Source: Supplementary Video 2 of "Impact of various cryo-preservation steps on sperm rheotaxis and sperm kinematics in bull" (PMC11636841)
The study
The authors put bull semen into microfluidic channels with a gentle flow and use computer-assisted sperm analysis to measure rheotaxis (how sperm orient and swim relative to a flow) and swimming parameters, after different steps of cryopreservation.

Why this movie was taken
It belongs to the part on frozen semen from one fertile bull, extended in egg yolk citrate with glycerol, frozen in straws, thawed at 37 °C and diluted in sodium citrate. It is a single phase-contrast view with no fluorescent marker; colours are not labels. For this part the paper describes a PDMS channel 200 µm wide and 20 µm high, with flow driven by hydrostatic pressure at an average of 32 µm/s. The two long horizontal lines are presumably the channel walls. The methods give a 40× objective and 30 frames per second; the file's playback speed is not stated. No clock, scale bar or flow arrow is visible in the first and last frames, and the flow direction is not stated.

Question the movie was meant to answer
How do frozen-thawed sperm orient and move, head and tail, relative to the flow?

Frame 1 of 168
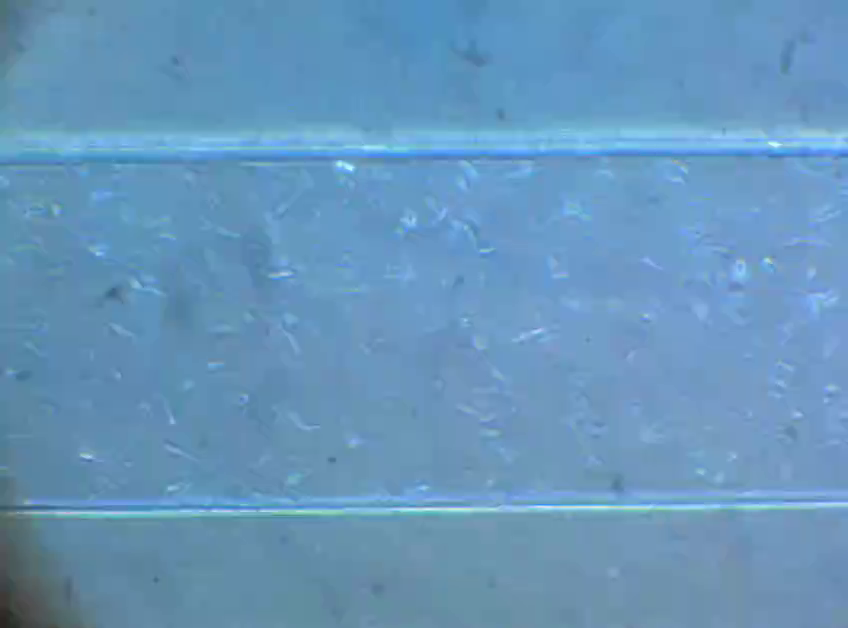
Thawed bull sperm fill a shallow channel, where each cell's beating tail will be set against a gentle flow. A bull sperm is a flat, paddle-shaped head carrying condensed DNA and the acrosome, joined to a mitochondria-rich midpiece and a long flagellum, in which dynein motors slide microtubules to make the bending wave. In other work, rheotaxis needs little or no flow sensing: a swimmer near a surface has its head held in slow fluid while shear sweeps the tail downstream, so the cell turns to face upstream. Only a cell that beats strongly enough then makes headway. Freezing and thawing can damage membranes, mitochondria and axonemes, so the experiment asks how many survivors still orient and advance, and how the rest drift.

At this moment the sperm are spread across the whole width between the walls, with no obvious common heading: neighbouring heads lie along, oblique to and across the channel. Some heads appear as thin bright slivers and a few as ovals, probably flat heads seen edge-on and face-on, which would suggest that cells roll or tumble at different angles. Most tails are too faint to follow, so one still frame cannot separate swimmers from passively carried cells, or show which way is upstream.

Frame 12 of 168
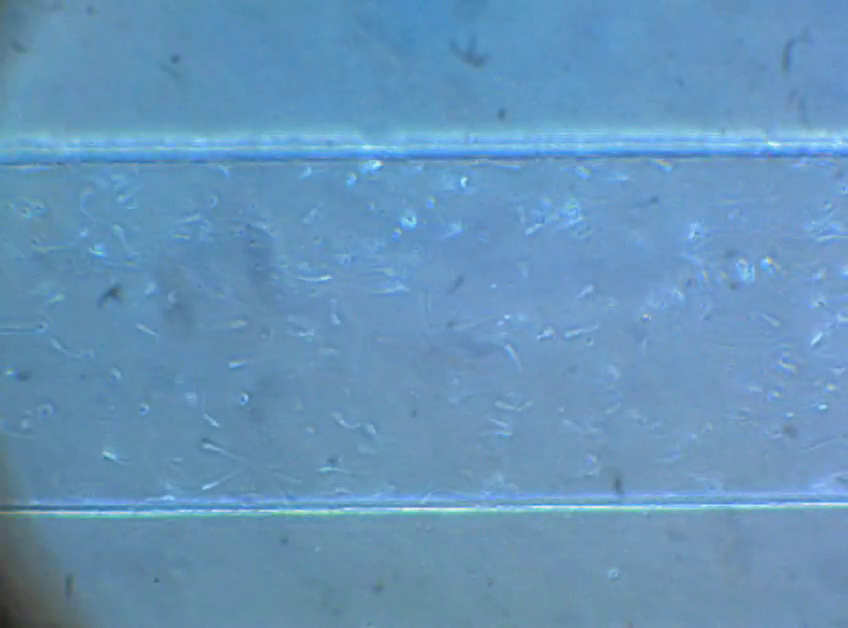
Two kinds of movement appear at once: most sperm are carried along the channel, while a few beside the upper wall swim the other way. Across the middle, cells of every heading shift about 10–20 µm toward the right-hand end (scaled from the 200 µm channel). Movement in one shared direction whatever the heading is what passive transport would produce, so downstream is probably to the right. The picture hardly changes for the first four frames, so if playback is real time the drift is about 65 µm/s, roughly twice the stated mean flow.

Against this, two sperm near the upper wall advance about 30 µm toward the presumed upstream end. Passive cells cannot do that, so some survivors have a working flagellum, and slow fluid beside the wall lets their thrust win. Drifters travel at unequal speeds, probably because they sit at different depths: fluid is slow near floor and ceiling and fastest midway. A few bright bodies hold their place, most likely stuck to a surface.

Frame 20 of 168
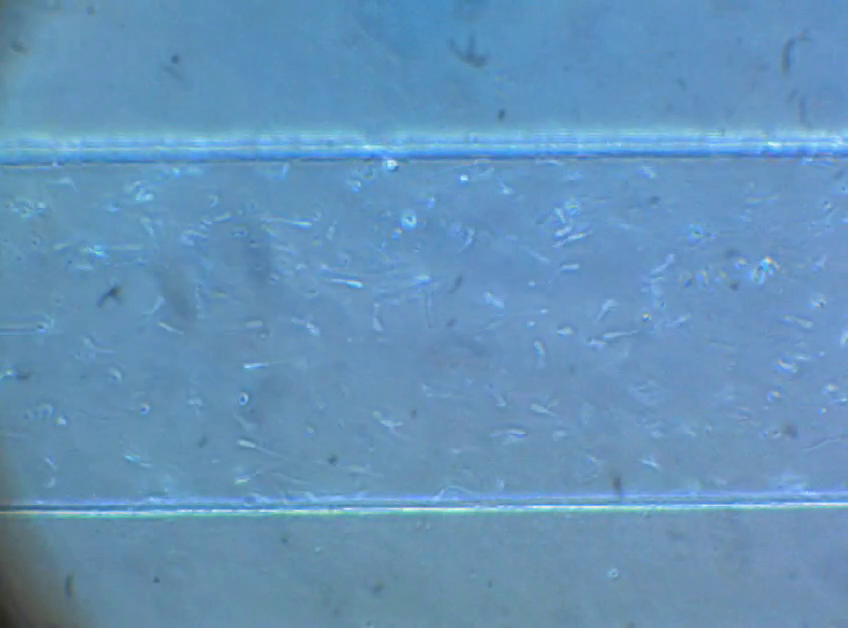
Flow and propulsion now sort the sperm by position: those in the middle keep drifting rightward, while some along both side walls make steady headway upstream. One swimmer hugging the upper wall gains about 30 µm and one near the lower wall about 22 µm, over 80 µm/s in real time. In other work, bull sperm gather along walls and corners of rectangular microchannels (PMC4876399) and swim upstream along walls under shear (PMC4031982), which fits. A third, in the upper half and well away from the wall, gains nearly as much, probably close to floor or ceiling.

Away from these swimmers, one cell in the lower half has its head toward the left, the presumed upstream side, and its tail trailing to the right. This is the posture expected of rheotaxis, yet it is carried about 20 µm backward, so orientation alone does not bring headway. Other sperm travel head-first downstream. Drifters cover about 10–20 µm each, the fastest above the roughly 50 µm/s peak expected for a 32 µm/s mean, so flow or playback may be faster than assumed.

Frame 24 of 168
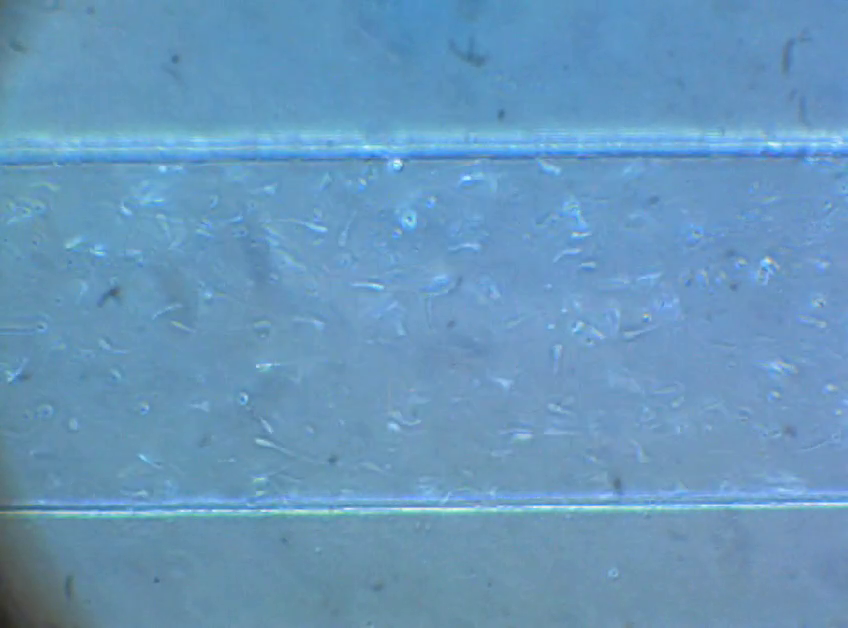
The current still carries most sperm downstream, while the upstream run along the upper wall continues: the same swimmer gains about another 14 µm, and one in the upper half about 10 µm. Such persistence over several frames, against neighbours moving the other way, needs a sustained flagellar beat.

Drifting cells travel about 10 µm toward the right whatever their heading: one near mid-width stays crosswise, and the head-upstream cell in the lower half keeps its posture while still losing ground. Their steady, similar steps fit transport by flow.

Between these extremes, a cell in the upper half swings from a steep angle to nearly lengthwise and shifts several micrometres toward mid-channel with almost no downstream drift. A second, close to a stuck cluster, also flattens toward the channel axis. Turning that quickly in the viewing plane probably involves beating, since shear across the width is weak away from the side walls. Slow fluid near floor or ceiling, or brief adhesion, could also hold these two back.

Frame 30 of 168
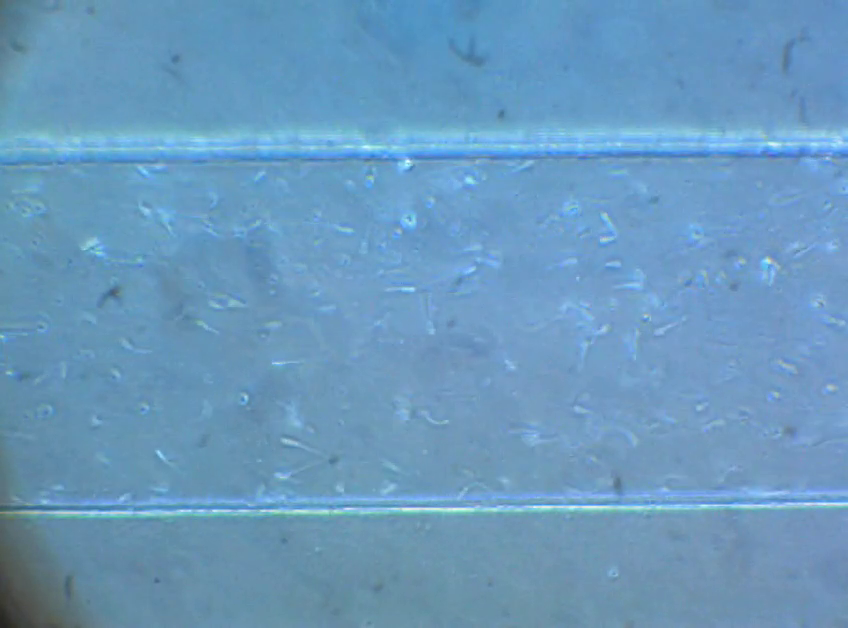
Sperm near the side walls keep gaining ground upstream while those farther in are swept back. The upper-wall swimmer advances about another 27 µm, and one near the lower wall about 20 µm. Slow fluid at a wall, and the tendency of swimmers to stay beside it, probably give them this advantage.

Farther from the wall, two sperm in the lower half show that facing upstream is not the same as moving upstream. The head-upstream cell followed earlier keeps its posture but loses about 15 µm. Just below it a second cell, its tail now visible, also trails that tail downstream while its head drifts back roughly as far. Shear close to a surface could have swung both tails, but two cells are too few to exclude chance.

Elsewhere cells pass downstream without reorienting. A V-shaped pair in the upper half, or perhaps one sharply bent sperm, travels about 15 µm as a unit, and a hooked cell in the lower half keeps a similar curve, suggesting a weak or absent beat. The bright body at the upper wall advances only about 6 µm, as wall drag predicts.

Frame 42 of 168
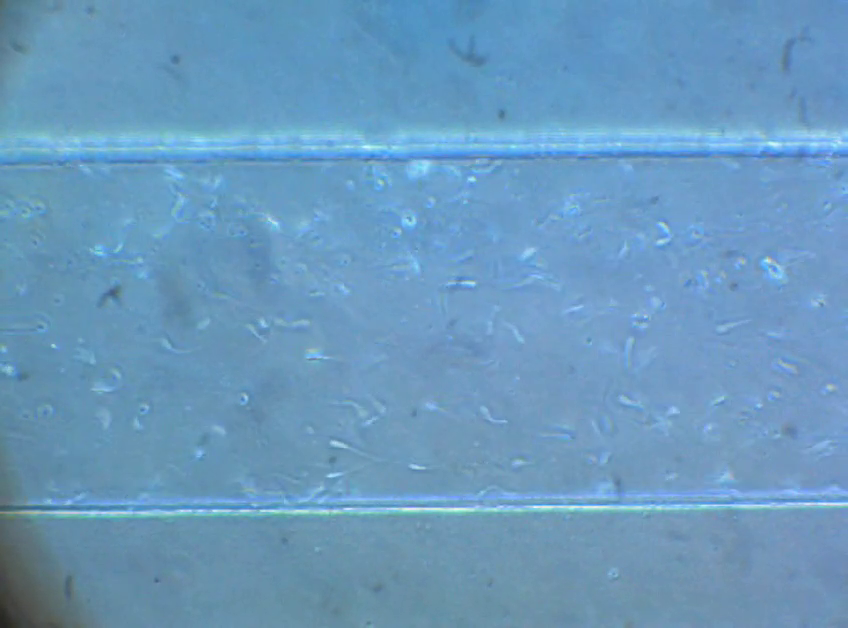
Upstream movement is confined mostly to the edges of the channel. Along the upper wall one swimmer gains about 40 µm before leaving the view, and several near the lower wall gain about 15–30 µm.

Three sperm farther in also face upstream, with heads legible and tails trailing, yet the flow carries them backward. The lower-half pair lose about 28 µm together. Nearer mid-width, a lengthwise cell shows a compact bright head upstream with its tail downstream, and it slips back only about 20 µm. Its head broadens from a thin sliver, as a flat head does when the cell rolls.

Drifting neighbours move faster: the crosswise cell, the V-shaped pair and a lengthwise cell in the upper half each go about 33–36 µm, or 80–90 µm/s in real time. The upstream-facing cells may be slowed by weak thrust, but slower fluid near floor or ceiling would both hold them back and favour this posture, so the lag alone does not prove propulsion. The hooked cell slowly opens into a shallow S, through a weak beat or tumbling.

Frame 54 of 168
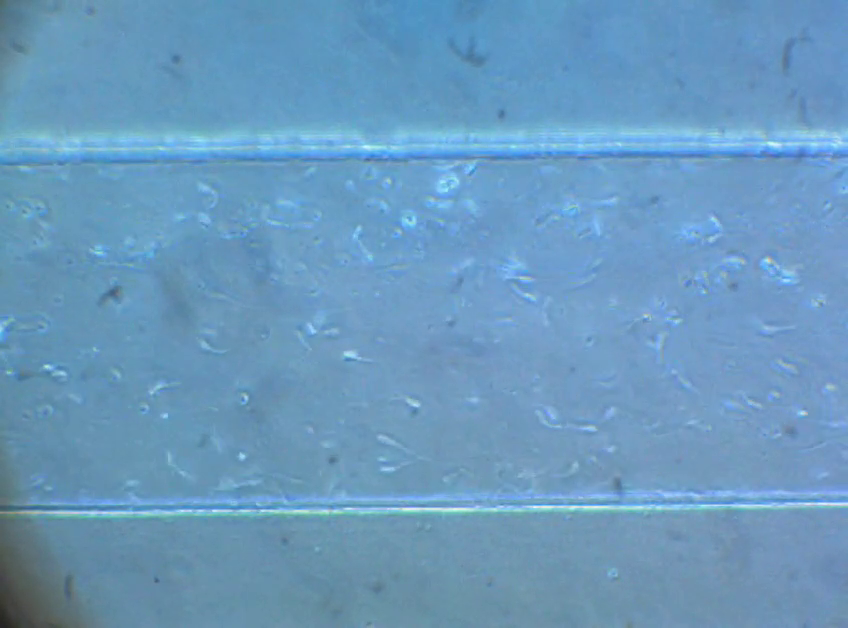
The lower wall now carries the strongest upstream traffic, with several sperm gaining about 35 µm each while the middle of the channel drifts the other way. One of them leaves the wall as it goes, reaching nearly 40 µm from it without losing headway, probably by staying close to floor or ceiling.

Upstream-facing sperm deeper in the channel are still carried back: the lower-half pair by about 22–29 µm and the compact-headed cell nearer mid-width by about 23 µm, all with tails downstream. The pair's tails keep meeting at one downstream point as both cells move. They may be tangled or stuck together, so the pair should not be counted as two independent cases of rheotaxis.

The hooked cell drifts about 32 µm and nearly catches a lengthwise cell that covers only about 12 µm. A crosswise sperm beside a stuck cluster almost stops, probably through brief adhesion, though beating is possible. The bright body rolls away from the upper wall, to about 15 µm from it, and shows as a rounded object much broader than a sperm head, perhaps another cell type or a clump.

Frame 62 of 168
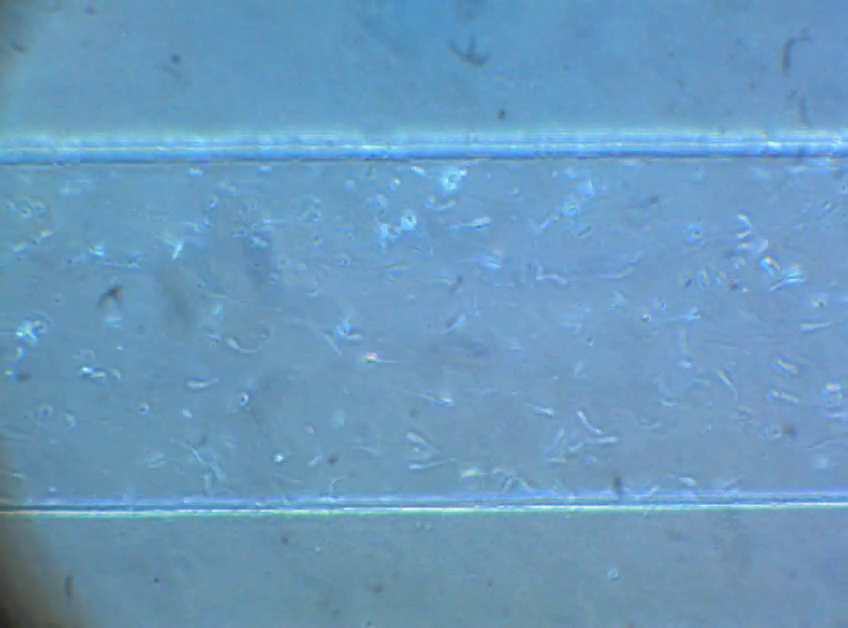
Several sperm gain ground upstream, and not only at the walls. Two swimmers along the upper wall advance about 25 µm each, and two near mid-width cover about 27–30 µm against the drift, roughly 100 µm/s in real time. The mid-width cells change angle and outline as they go, as expected when a beating flagellum swings the head. They probably keep to the slow fluid near floor or ceiling.

Weaker or passive cells are carried back, but not equally. The lower-half pair lose about 18 µm, their tails still converging, while the compact-headed cell nearer mid-width keeps its tail straight downstream and loses only about 12 µm, through slow fluid or weak thrust. Close by, another sperm flattens toward the channel axis with its brighter end, probably the head, facing downstream, and moves about 17 µm. Alignment with the channel therefore does not mean facing upstream.

The crosswise sperm that had nearly stopped moves again, so any adhesion was brief. In the upper half, a bright sperm changes from nearly straight to sharply bent within a few frames, hinting at a live beat.

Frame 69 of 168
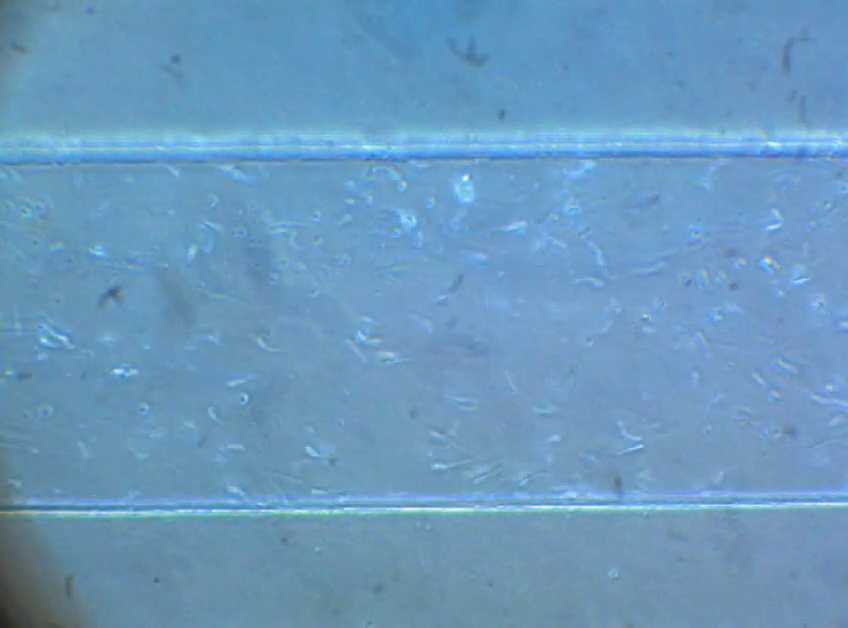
The flow divides the sperm by position and strength: about a dozen move upstream while most drift. A swimmer along the upper wall gains about 32 µm and one in the lower half about 21 µm, and a cell near mid-width keeps climbing, by about 23 µm, drifting slowly toward the upper wall as it does. Crossing the flow sideways while advancing needs the cell's own propulsion.

Among cells that lose ground, speed partly follows heading. The compact-headed cell nearer mid-width keeps its tail downstream and loses only about 9 µm, and the lower-half pair lose about 13 µm with tails still converging. By contrast, a lengthwise sperm in the upper half, its bright head downstream and tail trailing, covers about 22 µm. Thrust subtracting from the current in the first cells and adding to it in the last would give this order, but depth could give it too.

The steep sperm beside the compact-headed cell moves about 13 µm without turning, so slow travel does not by itself bring alignment.

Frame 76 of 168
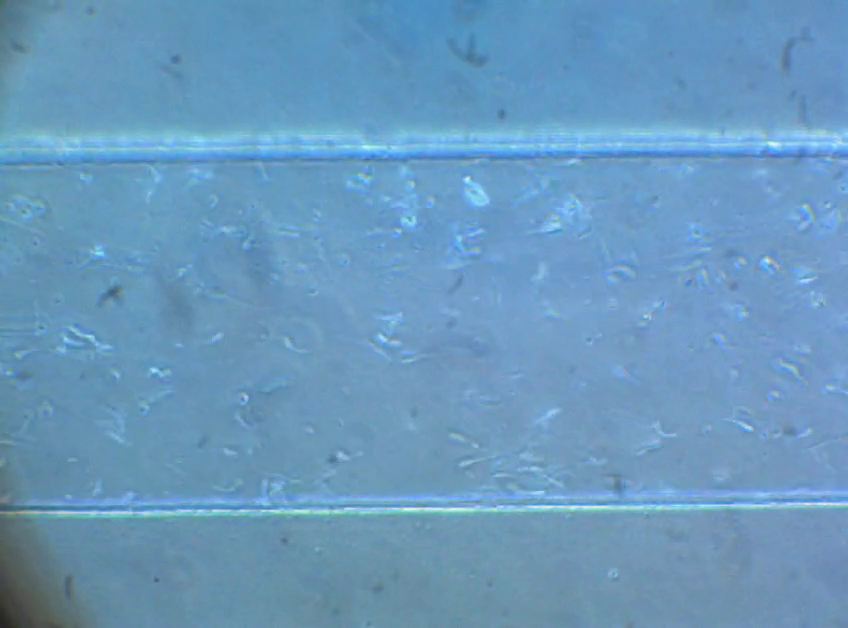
Upstream swimmers are now at their most numerous so far, at least a dozen across the width. The upper-wall swimmer gains about 30 µm, and cells in the lower half about 23 µm each as they angle away from the wall toward mid-channel. Swimmers therefore cross the channel as well as follow its sides, so motility is not rare in this thawed sample.

The upstream-facing drifters still lose ground: the lower-half pair about 11–16 µm and the compact-headed cell nearer mid-width about 12 µm, tails still downstream. The head-downstream sperm in the upper half covers about 20 µm before overlapping a stuck cluster, so the speed order of the last interval repeats, still without separating thrust from depth.

The rounded bright body, now about 20 µm from the upper wall, advances only about 7 µm and tilts, as shear would turn even a passive object. In the lower half, what appears to be the hooked sperm and its lengthwise partner travel about 15 µm together as a Y, so they may be stuck together. An arched sperm in the upper half curls more tightly while drifting, through beating or tumbling.

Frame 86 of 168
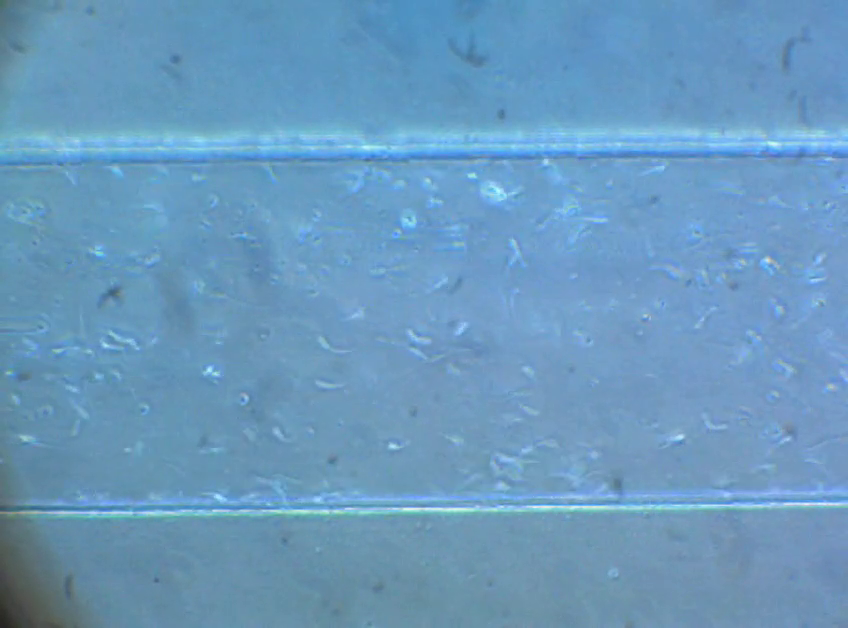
The upstream runs persist while the current carries the rest. Near the upper wall one swimmer gains about 30 µm, and in the lower half others gain about 24–28 µm, some tens of micrometres from the wall. The same fluid takes their neighbours downstream, so swimming strength and depth, not position across the width alone, decide who advances.

Two encounters among drifters look less like capture. The lengthwise, head-downstream sperm in the upper half comes out on the far side of the stuck cluster after about 23 µm of steady travel, so it probably crossed at another depth. Just below, a curled shape, probably the arched sperm, becomes a Y and then an inverted V while drifting about 27 µm; tumbling, beating, or two joined cells changing position would all fit.

The rounded bright body moves only about 11 µm although it is about 20 µm from the upper wall, so drag from floor or ceiling probably holds it back. The lower-half pair drift into a crowd and can no longer be separated, so their head-upstream posture cannot be confirmed.

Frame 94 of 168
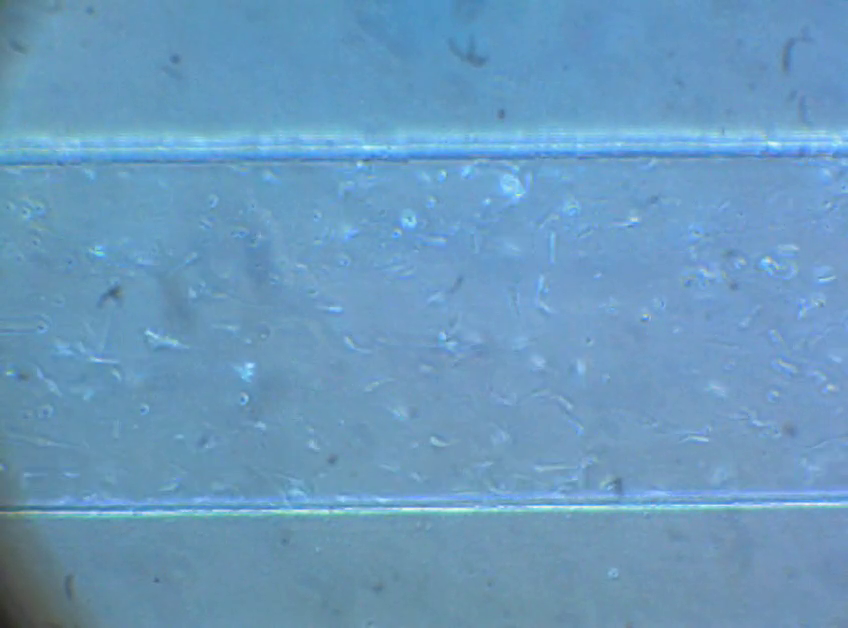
Upstream headway is seen beside the lower wall, where two sperm gain about 24 and 32 µm, the faster at over 110 µm/s in real time. Slow fluid at the wall helps, but that pace still needs a strong beat.

A slower run can be followed closely near mid-width, where a cell moves about 15 µm toward the left-hand end while its neighbours drift the other way. Its bright part, probably the head, keeps tilting as it advances, as expected when a beating flagellum swings the head. Its tail is too faint to show whether head or tail leads, a limit that applies to most upstream swimmers here, so propulsion is clear but heading is not.

That cell passes beneath a drifting group whose arc-shaped and straight parts have moved together and now draw into one compact shape, as joined cells would. Farther upstream, a curved sperm keeps its shallow arc and drifts about 14 µm, while the cell below it goes about 28 µm, depth probably contributing to that difference. The inverted V can no longer be identified, so its parts may have separated.

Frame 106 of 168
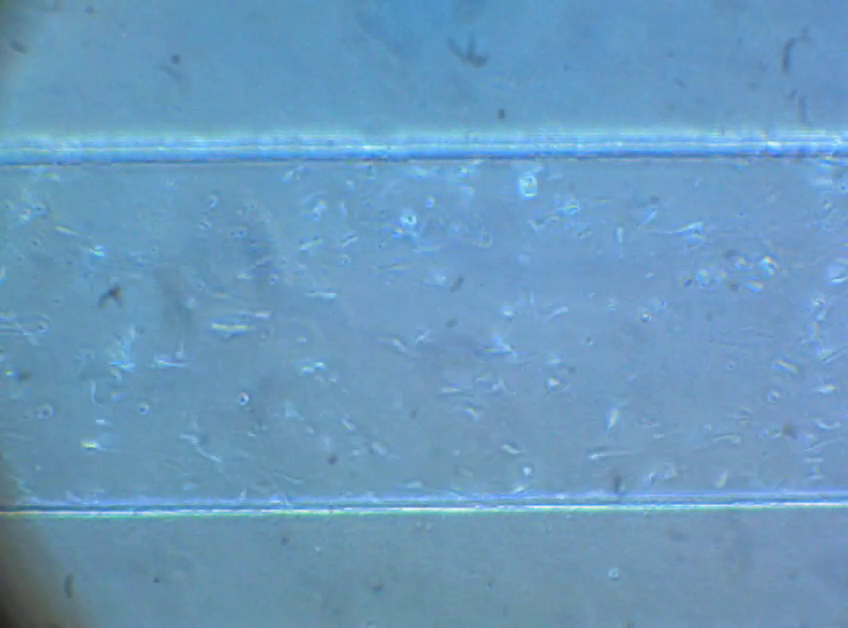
The current has begun to strengthen, yet upstream swimmers keep their headway. Drifters followed through these frames speed up by roughly 15–35 µm/s in real time. Even so, two sperm near the lower wall advance about 42 and 49 µm, one in the upper half, some 50 µm from the wall, about 37 µm, and one against the upper wall about 34 µm. Near-surface swimmers feel little of the faster fluid midway, which would explain this.

The slower swimmer near mid-width gains a few micrometres more before overlapping a sperm drifting the other way, after which I cannot separate them.

Two bright shapes left of mid-channel turn as they drift. One, starting above a stuck round body, changes from crosswise to nearly lengthwise; the other, fan-shaped at first, becomes a lengthwise bar. Each is carried about 38 µm downstream, so they align without gaining ground, through tumbling in shear, beating or separating partners. A curved cell in the lower half straightens somewhat while travelling about 43 µm, over 100 µm/s in real time, while the arc-shaped sperm near mid-width goes only about 25 µm.

